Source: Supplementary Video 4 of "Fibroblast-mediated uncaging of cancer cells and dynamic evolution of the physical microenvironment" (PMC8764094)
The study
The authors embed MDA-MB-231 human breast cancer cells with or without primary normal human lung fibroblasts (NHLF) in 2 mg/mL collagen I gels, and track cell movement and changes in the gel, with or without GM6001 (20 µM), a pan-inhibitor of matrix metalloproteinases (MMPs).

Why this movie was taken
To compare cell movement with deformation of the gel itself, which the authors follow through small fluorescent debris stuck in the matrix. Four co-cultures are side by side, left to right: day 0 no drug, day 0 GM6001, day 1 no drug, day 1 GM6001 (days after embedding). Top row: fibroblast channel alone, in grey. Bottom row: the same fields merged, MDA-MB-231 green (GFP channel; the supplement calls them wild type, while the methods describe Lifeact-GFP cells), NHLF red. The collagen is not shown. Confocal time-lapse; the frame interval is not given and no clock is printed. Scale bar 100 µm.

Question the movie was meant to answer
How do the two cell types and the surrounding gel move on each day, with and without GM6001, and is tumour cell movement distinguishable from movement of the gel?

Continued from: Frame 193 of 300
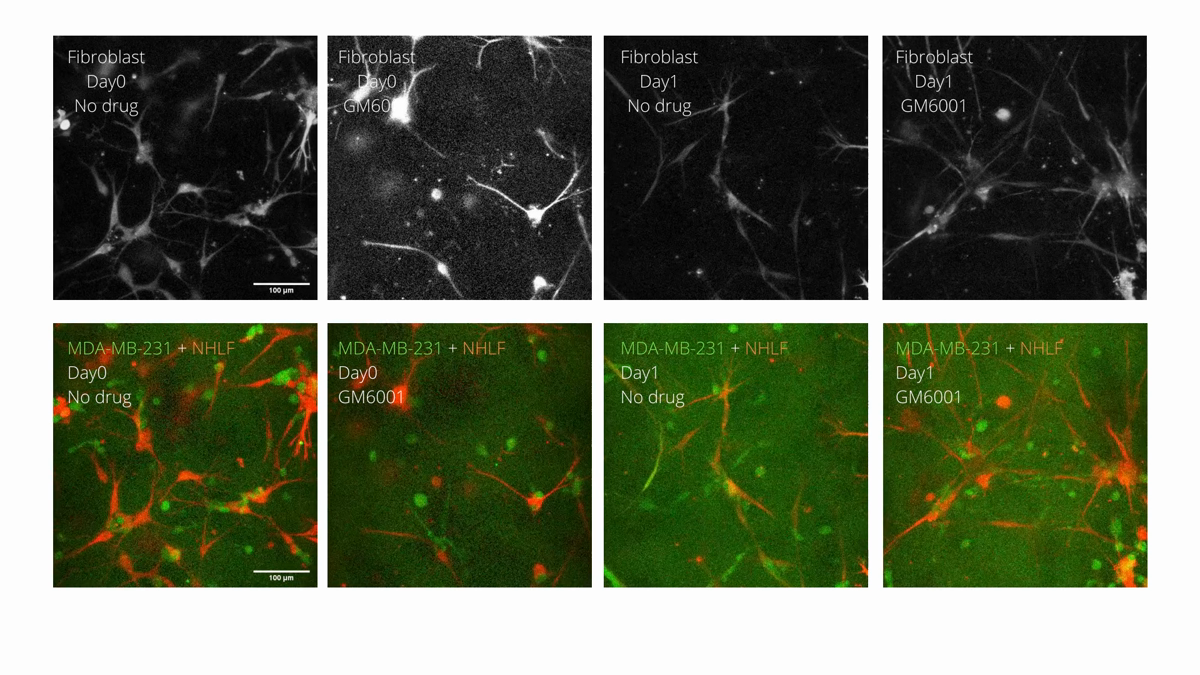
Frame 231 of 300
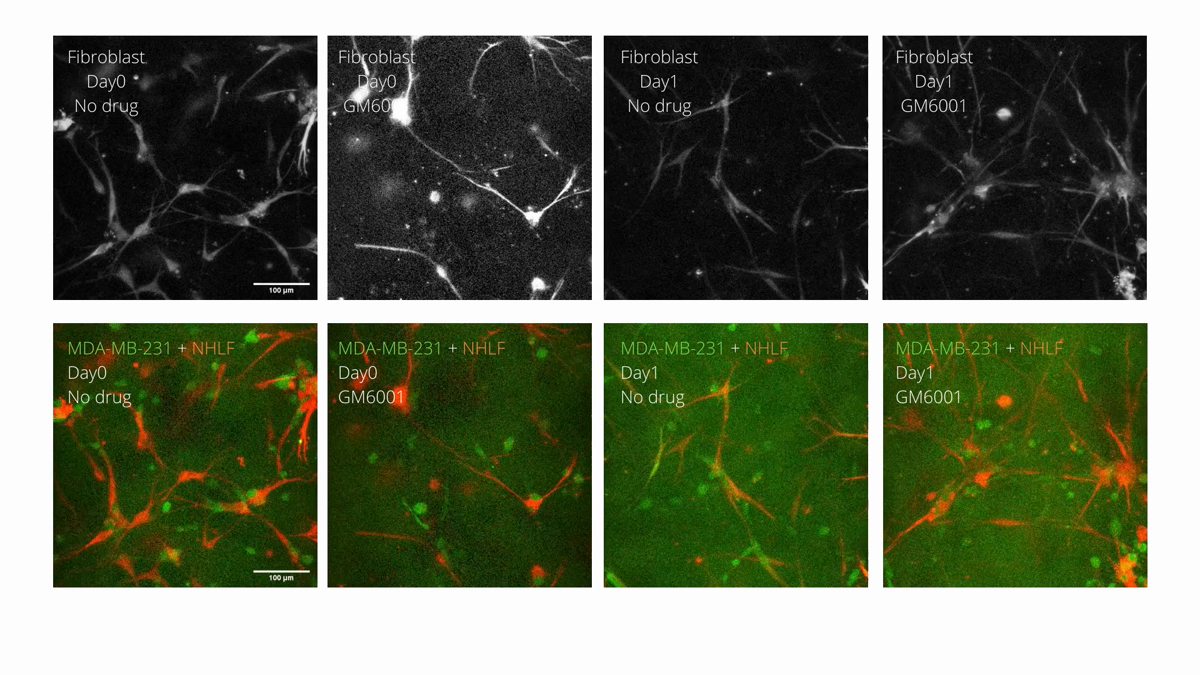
On day 0 with GM6001, two fibroblasts are bridging the gel between them. The upper fibroblast's very fine process grows toward the star-shaped cell as that cell's left arm also reaches out. By about the middle of this interval they meet or overlap, and the line then persists. Aligned collagen between the cells may guide them, and the blocked MMPs are evidently not needed. Real contact cannot be told from overlap in depth. Both bodies and the specks beside the arm stay nearly put, so the bridge has not visibly shortened or hauled the matrix. Below, the tumour cell with the long process separates from the remains of its lobed clump and draws its rear in toward its tip, becoming a free spindle. Its round neighbour hardly moves, so this is active movement without the blocked MMPs.

Without drug, the lower-left group's upper arm thickens into a longer spindle reaching upward, while the small fibroblast that left it stays put.

On day 1 without drug, the left-edge cell carrying both signals brings its rear forward by about 25 µm with its front fixed. In day 1 GM6001, a round tumour cell above the left cluster broadens and becomes two-lobed by the end, possibly dividing. The clusters keep their spacing.

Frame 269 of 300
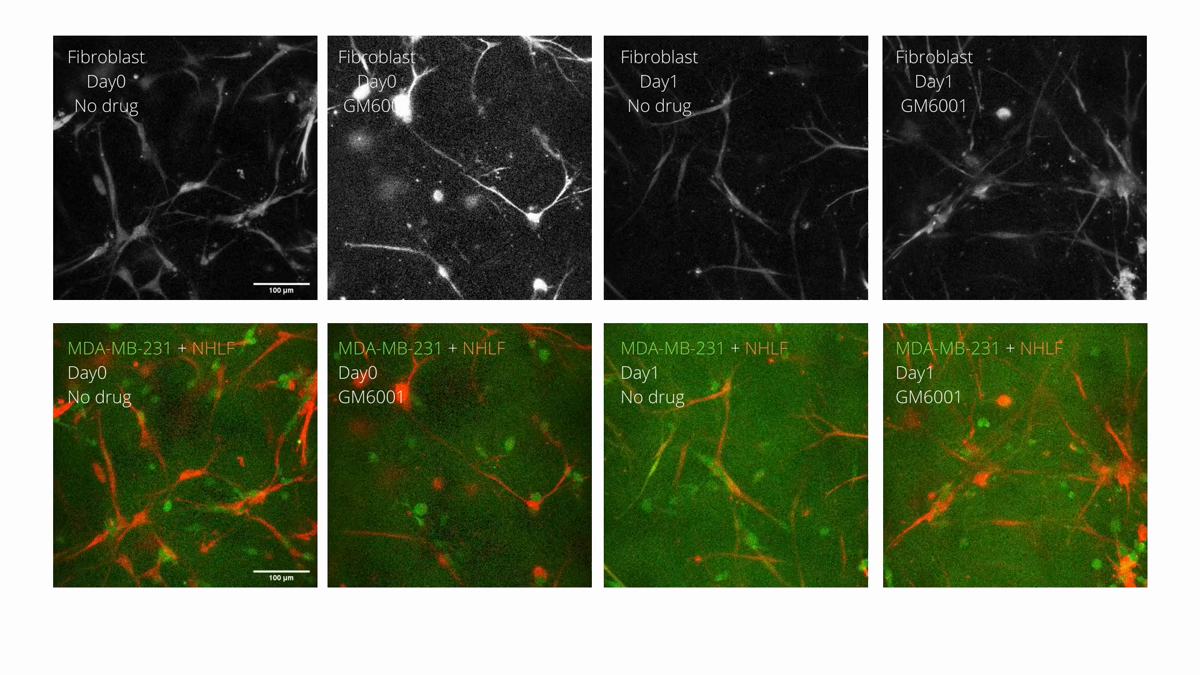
On day 0 without drug, the fibroblasts are slimming into a network of long, thin processes. The lower-left group's upper arm thins progressively into a more even strand, and the fibroblast by the lower-right tumour cells narrows as its processes stand out more sharply. The small fibroblast that earlier slid off the upper arm loses its long leading process from view and remains as an oval body beside the strand, so its migration has paused. Below the right clump, a tumour cell lengthens along a fibroblast process; fibroblasts may now offer it a track.

With GM6001, the bridge between fibroblasts persists without clear shortening, and the lower-left process reaches slightly further, so maintaining these long processes does not need the blocked MMPs.

On day 1 without drug, the forked fibroblast left of the arc drops its side branch and straightens, ending nearly parallel to the neighbouring cell that carries both signals. That cell has stopped after its long crawl and stays elongated. A process from the arc's upper hub becomes prominent, through remodelling or refocusing. The drug-treated clusters keep their spacing, while the two-lobed tumour cell shows a deeper cleft but its halves stay together; division, shape change and overlap remain possible.

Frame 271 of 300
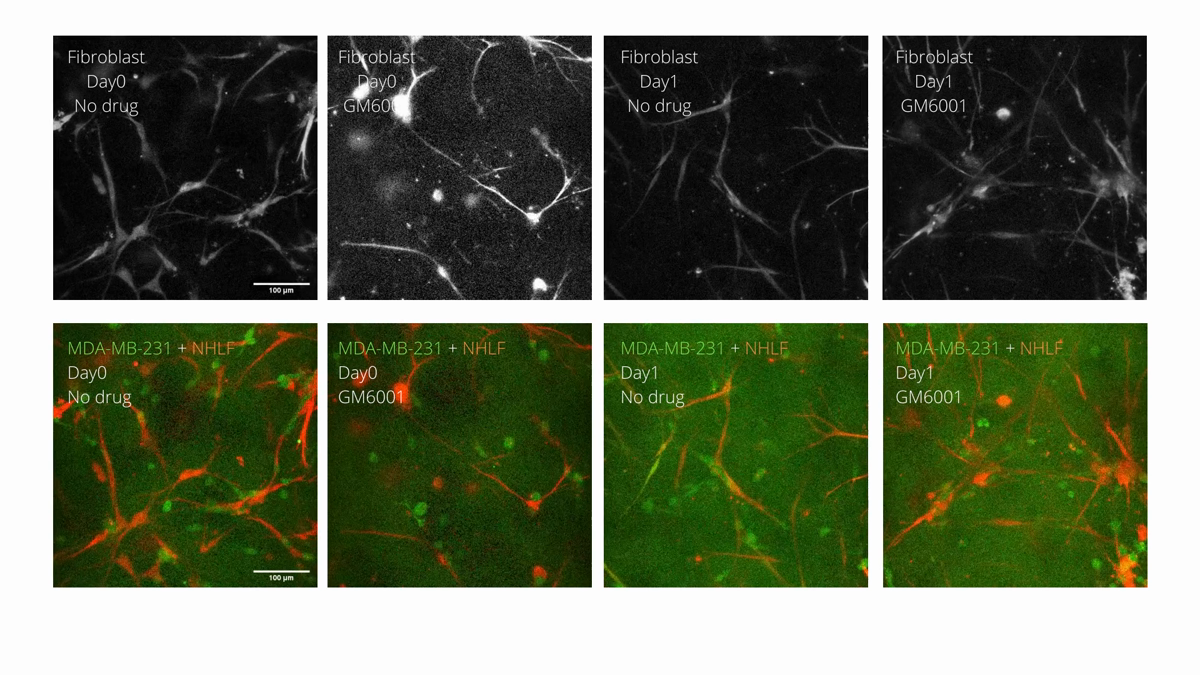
None of the four co-cultures visibly changes over this very short interval, so the fibroblasts are holding their processes steady rather than extending or retracting them in abrupt steps. In day 0 GM6001, the star-shaped fibroblast, its bridge toward the upper cell and the specks beside its arm all stay in place, with no sudden recoil or snap that would suggest a lost adhesion or released tension. This steadiness fits processes anchored to collagen, but it cannot show how much force they carry: a taut process in balance with a stiffening matrix would look the same as a slack one.

Tumour cells also keep their shapes and positions beside the fibroblasts. The two-lobed cell in day 1 GM6001 remains two-lobed without its halves separating, so division, shape change and overlap are still unresolved. The earlier remodelling is therefore slow compared with the time between frames.

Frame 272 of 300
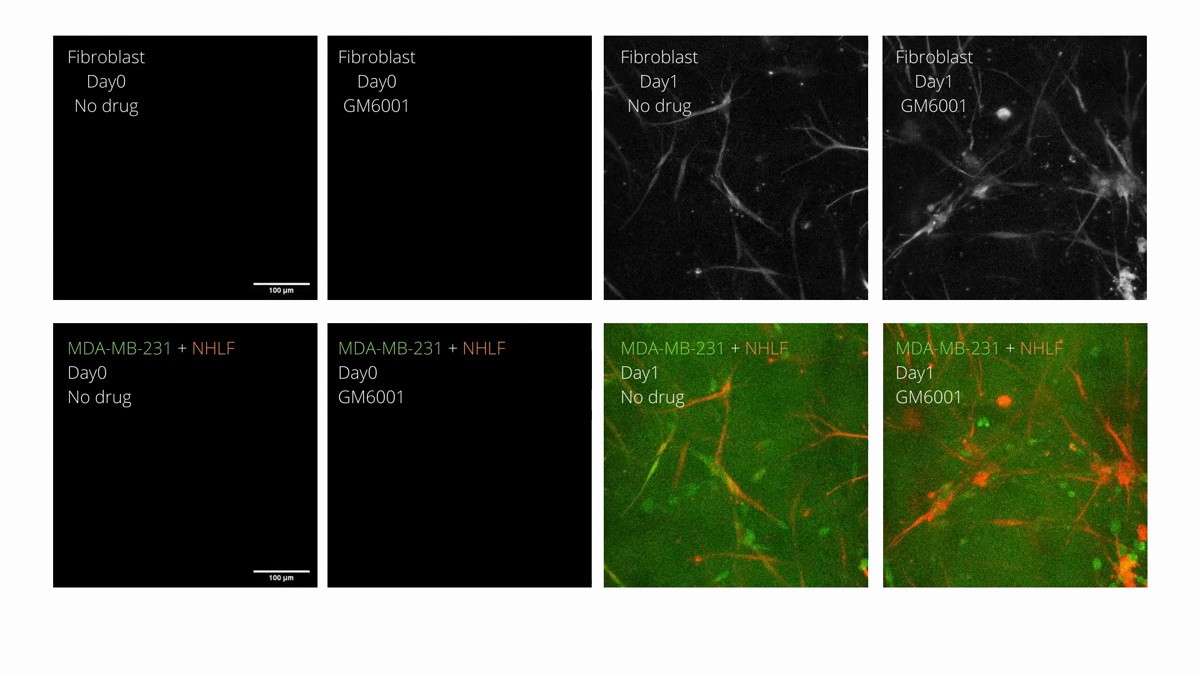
Nothing biological happened to the day 0 cells here: both day 0 recordings end, with every fibroblast, tumour cell and even the background vanishing at once in both conditions while day 1 continues. Death or detachment would be staggered and leave debris. The last day 0 evidence is therefore the preceding frame, in which fibroblasts had built long, anchored processes with or without GM6001 while most nearby tumour cells had moved little. Whether the GM6001 bridge would later have shortened and pulled on the collagen is left unanswered.

On day 1, the fibroblast arc and the drug-treated clusters keep their layout, and the tumour cells beside them hold position, with only slight changes in sharpness. The two-lobed tumour cell in GM6001 stands out a little more clearly, but its lobes have not moved apart enough to show division. Neither gel compaction nor independent tumour cell migration is evident in this step.

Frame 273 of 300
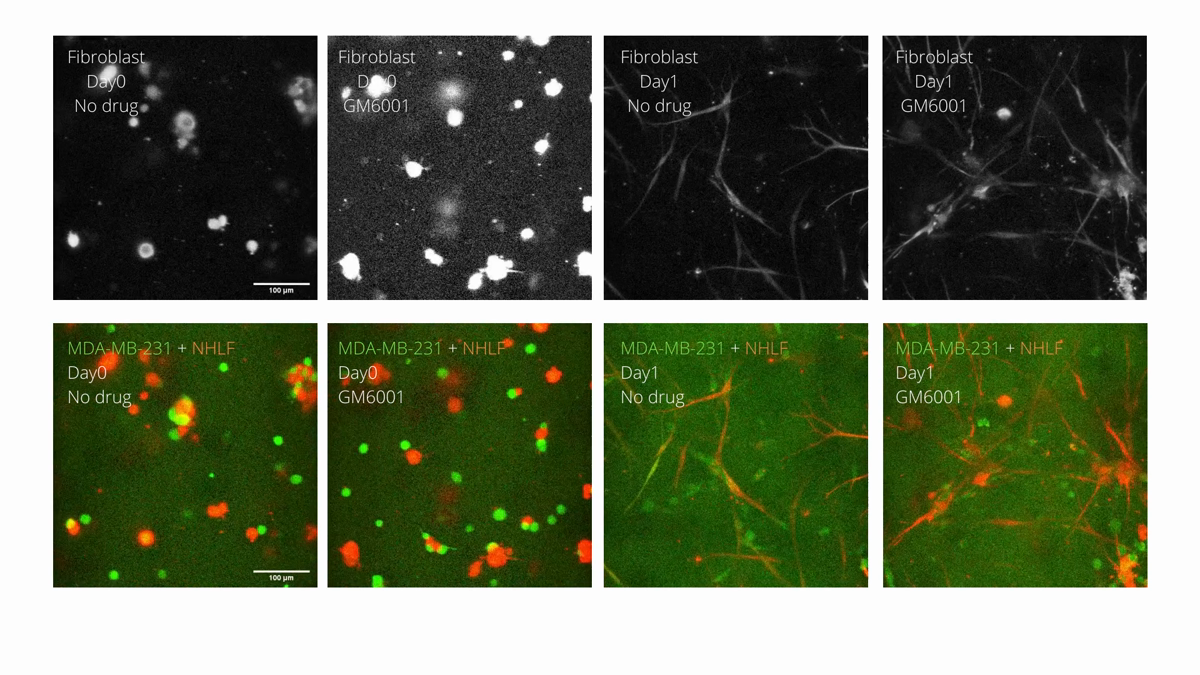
The day 0 cells have not rounded up again: both recordings have restarted from their opening fields, while day 1 runs on. Real de-adhesion would pass through retracting processes and would not restore the original clumps and neighbours in a single step. The blank frame was therefore the gap before a replay, and day 0 changes from here on repeat earlier biology and are not new events.

The restart does set beginning directly against end. Freshly embedded fibroblasts are mostly round, with a few short spikes in GM6001, whereas by the end of the recording they had built long, anchored processes in both conditions. That transformation belongs to the fibroblasts; most tumour cells in view began round and changed position little.

On day 1, the arc and the drug-treated clusters keep their layout, so no compaction shows. The two-lobed tumour cell in GM6001 dims in place without its lobes separating, so division remains unproven.

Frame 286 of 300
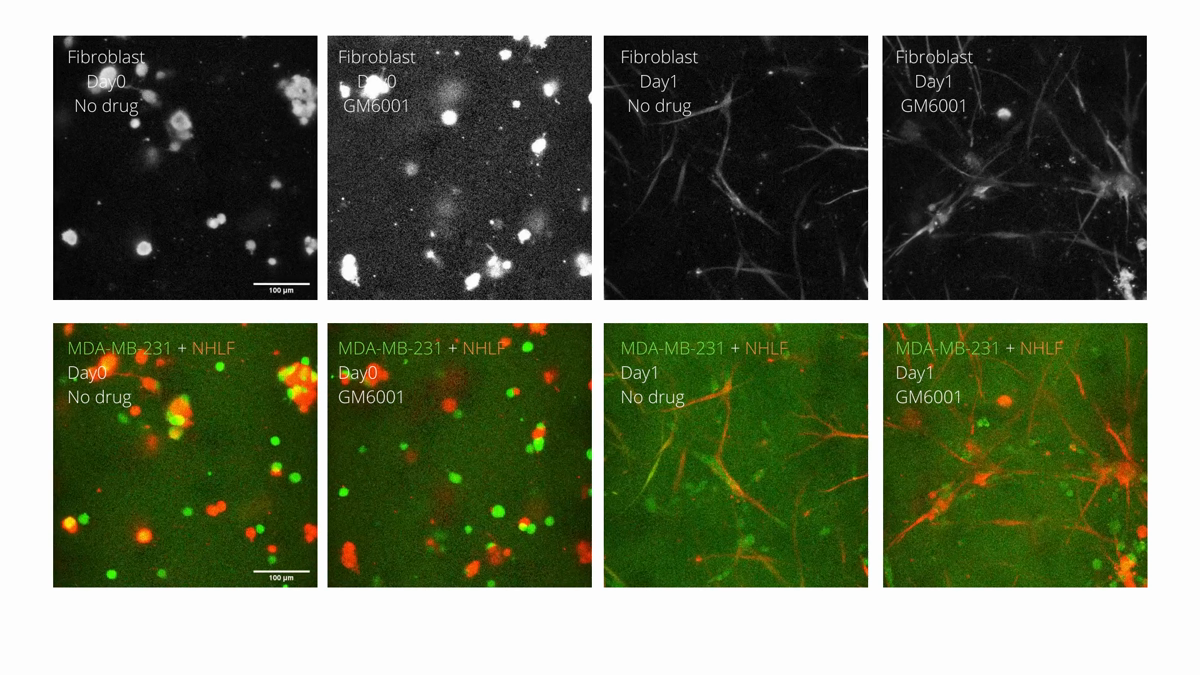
The replayed day 0 cells are again riding with a settling or drifting gel, so this interval repeats the opening of the recordings and adds no new behaviour. Most round fibroblasts and tumour cells shift a few micrometres in a similar direction while keeping their neighbours. In the no-drug field, fibroblasts and tumour cells gradually appear together near the lower right, as expected if a different depth is entering focus.

In GM6001, the spiked fibroblast left of centre loses its spikes from view and then dims as a whole, almost in place, while the large spiked cell at lower right shrinks to small bright remnants. Body and spikes fading together favours loss of focus over the retraction left open earlier. Gel movement and stage or focus drift still cannot be separated from these views alone.

On day 1, the arc and drug-treated clusters keep their layout, and nearby tumour cells only sharpen or fade. Their processes are stable over this interval, with no detectable compaction or clear tumour cell migration.

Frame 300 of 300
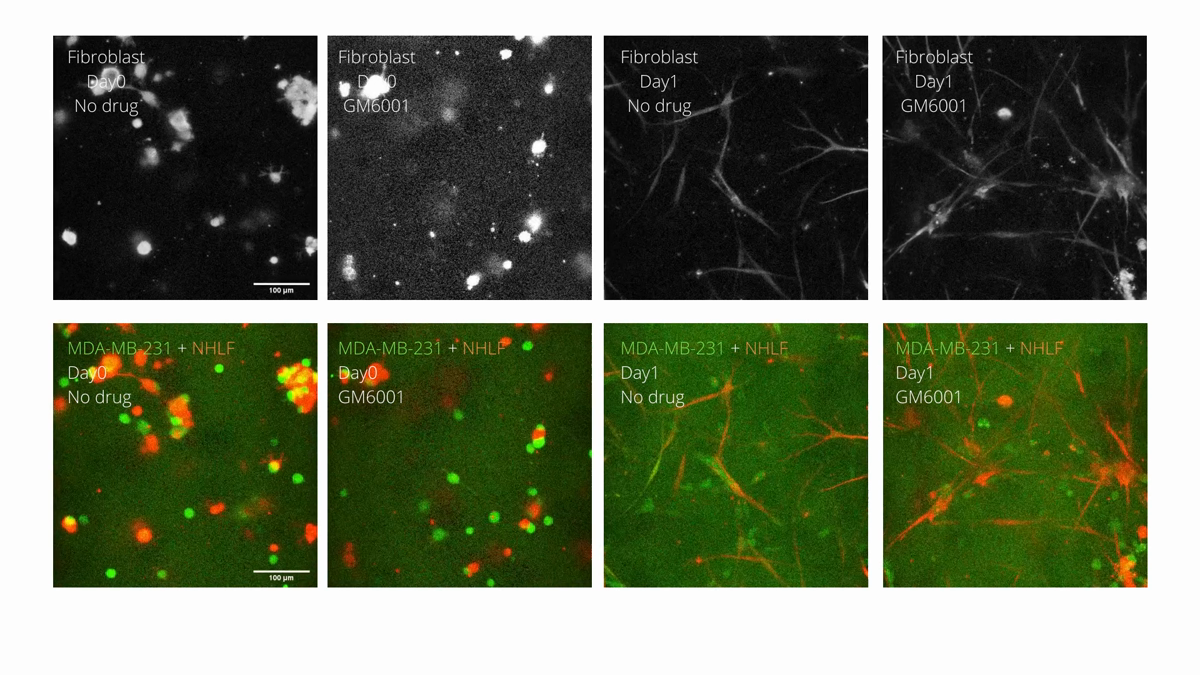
The replayed day 0 recording shows again how fibroblasts begin to grip collagen, and it refines an earlier reading. Without drug, the fibroblast paired with a tumour cell below the right clump is already visible as a smooth, round body before it overlaps its partner and then puts out radiating spikes. Because the body is in view first, the spikes more likely mark new actin-driven protrusion than a spiky cell merely entering focus, though sharper focus may help.

In GM6001, the lower-left fibroblast and the spiked one at lower right fade almost in place while another brightens beside a tumour cell, which again fits a depth shift in the gel or focus.

On day 1, the arc and drug-treated clusters keep their spacing to the end, and the two-lobed tumour cell never visibly separates, so division remains unproven. The untreated left-edge cell that crawled earlier stays where it stopped, elongated beside the straightened fibroblast. Tumour cell signal has dimmed in both day 1 fields, so slow or out-of-plane movement could be missed at this stage. Net compaction is not evident by eye; small gel strains would require tracking the debris.

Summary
Day 0 fibroblasts began mostly round, put out spikes by frame 24 and branched processes by frames 38-57, then lengthened and slimmed them to frame 271, probably by actin assembly with integrin adhesion. Cells also moved in depth, strongly until about frame 60, most obviously with GM6001, and hardly after about frame 80. With GM6001, one star-shaped fibroblast extended long arms and met or overlapped a neighbour's process by about frame 212. Most day 0 tumour cells stayed round and moved little, but one untreated cell divided (frames 80-104), another probably did (161-180), and one GM6001 cell elongated and left its clump (180-231). The day 0 recordings end at frame 272 and replay from 273.

Day 1 fibroblasts were already networked and kept their layout; the untreated arc lost its long upper limb from view between frames 57 and 193. Untreated tumour cells retracted, reversed and crawled beside it. One tumour cell retracted its tail (48-155), then backed about 35 µm from the arc (155-185).

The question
Yes in part. Shared in-plane drift was small: about 10 µm or less in the day 0 fields, and about 16 µm in both day 1 fields, mostly before frame 57. Its agreement between gels of the same day suggests stage drift. No consistent inward strain was measurable. The early day 0 depth shift coincides with fibroblast spreading in both conditions and then stops, which fits the early gel contraction the authors report, but settling or focus drift remains possible.

On day 1, tumour cell movement is distinguishable from the gel without drug. After subtracting debris and field motion, about 20% of untreated day 1 track segments moved more than 12 µm in 30 frames, against 4% with GM6001 and 6% and 1% on day 0 without and with drug. A purely tumour-labelled cell moved about 50 µm over frames 57-193 while debris moved only a few. MMP inhibition is thus associated with less tumour cell movement, while it did not prevent fibroblast spreading. Each condition is one field, segments are not independent, some moving segments come from a division or from a cell carrying both signals, and tumour signal dims with time. Local traction and depth motion need debris tracking in three dimensions.

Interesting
1. Two GM6001 fibroblasts grew processes toward each other and met or overlapped (frames 185-212). Fibroblasts may find neighbours along tensed, aligned fibres without the blocked MMPs. Confidence in the extension is high, in guidance or contact low. Test with collagen reflection z-stacks, a myosin inhibitor and laser cutting of the bridge.

2. The fastest sustained day 1 mover, an untreated cell at the left edge, advanced its rear over 100 µm (frames 82-231) and then stopped. It carries both signals, several times more fibroblast signal than other tumour cells. It could be a fibroblast with spectral overlap, a tumour cell that took up label, or two cells moving together. Confidence in the movement is high, in identity low. Test with nuclear labels and single-colour controls. In other collagen co-cultures, cancer-associated fibroblasts promoted MDA-MB-231 scattering through RhoA/ROCK in the tumour cells, even when RhoA was silenced in the fibroblasts [PMC5828213], so a ROCK inhibitor would test whether these moves are the cells' own.

3. A round fibroblast above the day 1 GM6001 clusters never visibly spread while its neighbours stayed extended (clear in frames 57-300). It may be dying, poorly adherent or confined by dense collagen. Confidence that it stayed round is high, in the cause low. Test with viability and adhesion markers, collagen imaging and drug washout.

